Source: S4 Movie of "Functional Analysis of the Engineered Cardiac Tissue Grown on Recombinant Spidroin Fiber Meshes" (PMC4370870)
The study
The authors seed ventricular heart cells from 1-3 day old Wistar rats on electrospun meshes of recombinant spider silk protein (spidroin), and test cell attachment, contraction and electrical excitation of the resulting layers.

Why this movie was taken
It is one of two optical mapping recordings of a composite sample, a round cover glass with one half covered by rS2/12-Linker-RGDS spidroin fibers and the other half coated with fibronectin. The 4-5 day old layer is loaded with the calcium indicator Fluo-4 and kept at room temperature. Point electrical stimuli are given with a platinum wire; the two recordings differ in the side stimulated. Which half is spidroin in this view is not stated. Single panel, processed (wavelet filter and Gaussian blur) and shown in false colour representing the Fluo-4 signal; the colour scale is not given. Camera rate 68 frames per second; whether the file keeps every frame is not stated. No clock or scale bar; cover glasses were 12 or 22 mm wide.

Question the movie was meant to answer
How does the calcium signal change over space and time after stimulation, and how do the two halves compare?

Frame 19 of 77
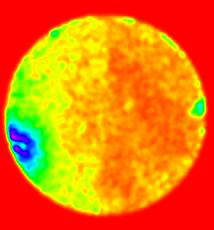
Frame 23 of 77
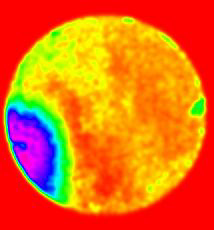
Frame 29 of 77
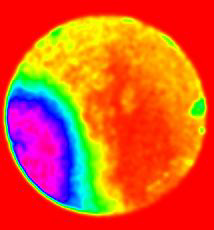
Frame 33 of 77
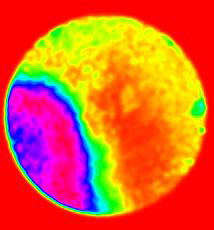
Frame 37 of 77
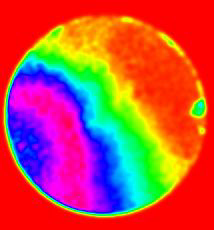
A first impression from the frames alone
An island in the far half has two near-half traits: higher resting signal and faster recovery. Frames: a small patch stands above its surroundings before the wave (faint at 14-18, clear at 29-35). The same place is the first in that part of the far half to recover (63-77), lengthening alongside the seam, after rising to about the same displayed peak as its neighbours. The notes described only the early recovery. Higher resting signal and faster decay are also what separates the near half from the far half. Inference: the island may carry near-half type support, such as a hole in the fibers or a stray tuft, or a different cell mix. It would be a built-in control because wave timing there matches its slow neighbours.

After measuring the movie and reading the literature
Heart-cell island that partly resembles the silk half
In one heart-cell sheet grown half on spider-silk fibers and half on coated glass, one small island on the glass side has a higher resting calcium signal and recovers earlier than the cells around it, as the silk side does, and it appears in both recordings of the sheet, but no image shows what lies under it.

What cannot be tested comes first. No file shows the fibers or cells at this spot, there is no second sample, and the movies are filtered displays. The cause is therefore open.

A sheet of newborn rat heart cells covers a glass that is half spidroin fiber and half fibronectin. Fig 7 shows that the left, first-excited half is fiber. The island lies on the fast fibronectin side, not among slow neighbours as the first reader supposed.

One island was seen, on one glass, in two of two recordings. In S4 it stands above its ring at rest by 0.02-0.05 against a sham spread of 0.009, from the first frames. It reaches about the same displayed peak, then its late signal is 0.06-0.12 lower, sham spread 0.016. Fitting the surroundings to the island on the rise alone and predicting the fall leaves a late shortfall below every sham at three of three positions. An offset or dimmer dye does not produce that. But the two traits peak about 15 pixels apart, and the fall between fixed levels is not steeper than shams. Recovery is earlier; a faster rate is not shown.

The companion, stimulated from the other side, is the best test. At the position predicted from disc outlines the resting excess returns clearly. The recovery evidence is weaker than it first looked: 96% of that half is clipped at the display ceiling, and the island mostly is not. With clipped values avoided, the shortfall remains below all shams in the upper lobe, but 2-4% of shams match it elsewhere, and the difference vanishes by the last frame.

The island goes the way of the fiber half in foot, size of rise and recovery. The contrast between halves is clear in S4; in S3 it has the same direction but clipping inflates it. In conduction the island is only mildly slower than its ring and nearer to fibronectin. Smaller, faster-decaying calcium signals on nanofibers are already known in human stem-cell heart cells (PMC4437999).

Stray fiber is possible; a hole in the fibers is not. A patch of different cell density or composition fits at least as well. Contraction motion remains open: such cultures visibly move. The paper uses these movies for conduction speed and does not mention the island or recovery in the text and figures read. What is left as new is one repeatable island in one sheet, which cannot serve as a control until someone images what is under it.

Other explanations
1. Cell density or composition (45%, untested). For: smaller gain, near-normal timing; S3 has another short-duration spot inside the fiber half (y78 x96, z -2.6). Against: that spot is weak in S4 (-0.5 frame); no image of this glass.
2. Stray fiber tuft (25%, untested). For: foot, gain and recovery go the way of the fiber half; polymer density could vary in microscopic regions. Against: little slowing (island vs ring 12.1 vs 16.1 px/frame in S4, 6.0 vs 8.7 in S3; fiber half 4.3, 3.7), though so small a patch is poorly resolved and the S4 value is within the ring spread; the two traits peak in different places. A hole in the fibers is excluded: the island is on the fibronectin side.
3. Debris, autofluorescence or uneven dye (10%). For: higher foot and lower gain; steepness not clearly changed. Against: gain plus offset leaves a late residual below all shams in S4 (3 of 3 positions) and in S3 at the upper (others 4.7%, 1.7%). It could cause the resting excess alone, with a separate cause for recovery.
4. Contraction motion (10%, not excluded). For: these cultures visibly contract (Fig 6; S1 and S2), and a word search found no uncoupler or motion correction in the paper. Against: raised already at rest, same sign in both wave directions, no clear opposite flank in S4.
5. Noise, filter, decoding or clipping alone (5%). Clipping exaggerates S3 and the filter exaggerates frames 29-35; neither explains S4 late recovery.
6. Blur from the fiber half (under 5%). Recovery is later at x 118 (26.8) than x 124-130 (23.8, 23.3) in S4, so the island is not a continuation of the seam; but that intervening strip is itself shorter than its control rows (28.1).

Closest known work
PMC4437999 (opened at calcium passages), nearest: human stem-cell heart cells on aligned PLGA nanofibers show slightly smaller Fluo-4 transients and significantly faster decay than on flat plates. Same: direction of gain and recovery on the fiber half and in the island. Differs: human cells, aligned PLGA, single-cell line scans, no island, no resting excess in the passages read. Left as new: only one island with those directions inside one sheet.
PMC4370870 (source, opened): speed and capture only.
PMC10604593 (opened in passages): small areas with different electrical properties pin spiral waves in cardiac monolayers. Same: local heterogeneity. Differs: no calcium recovery island.
PMC5554264 (search opening only): models myocyte and fibroblast mixing in neonatal rat layers; relevant to the composition rival, a lead only.

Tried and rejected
Pure offset or gain for S4: rejected by the rise-only fit; for S3 rejected firmly only in the upper lobe. My earlier use of S3 peak deficit and peak-based durations as clean support: withdrawn, the right half is clipped. 'Faster fall' as a rate: not supported in either movie at 0.8 to 0.6. Free-shift registration: best at zero shift (0.16) but carried by the patch (right-half map correlations without it -0.03, 0.01, 0.15), so registration rests on circle fits and seam. Two conspicuous S3 spots (x78 y42; x69 y88) map to the fiber half and are not the island. 50% recovery in S4 dropped (27% of far-half pixels lack it). Strongest S3 left outlier (y125 x38) not used: by inference, recovery cut off by the end of the movie.

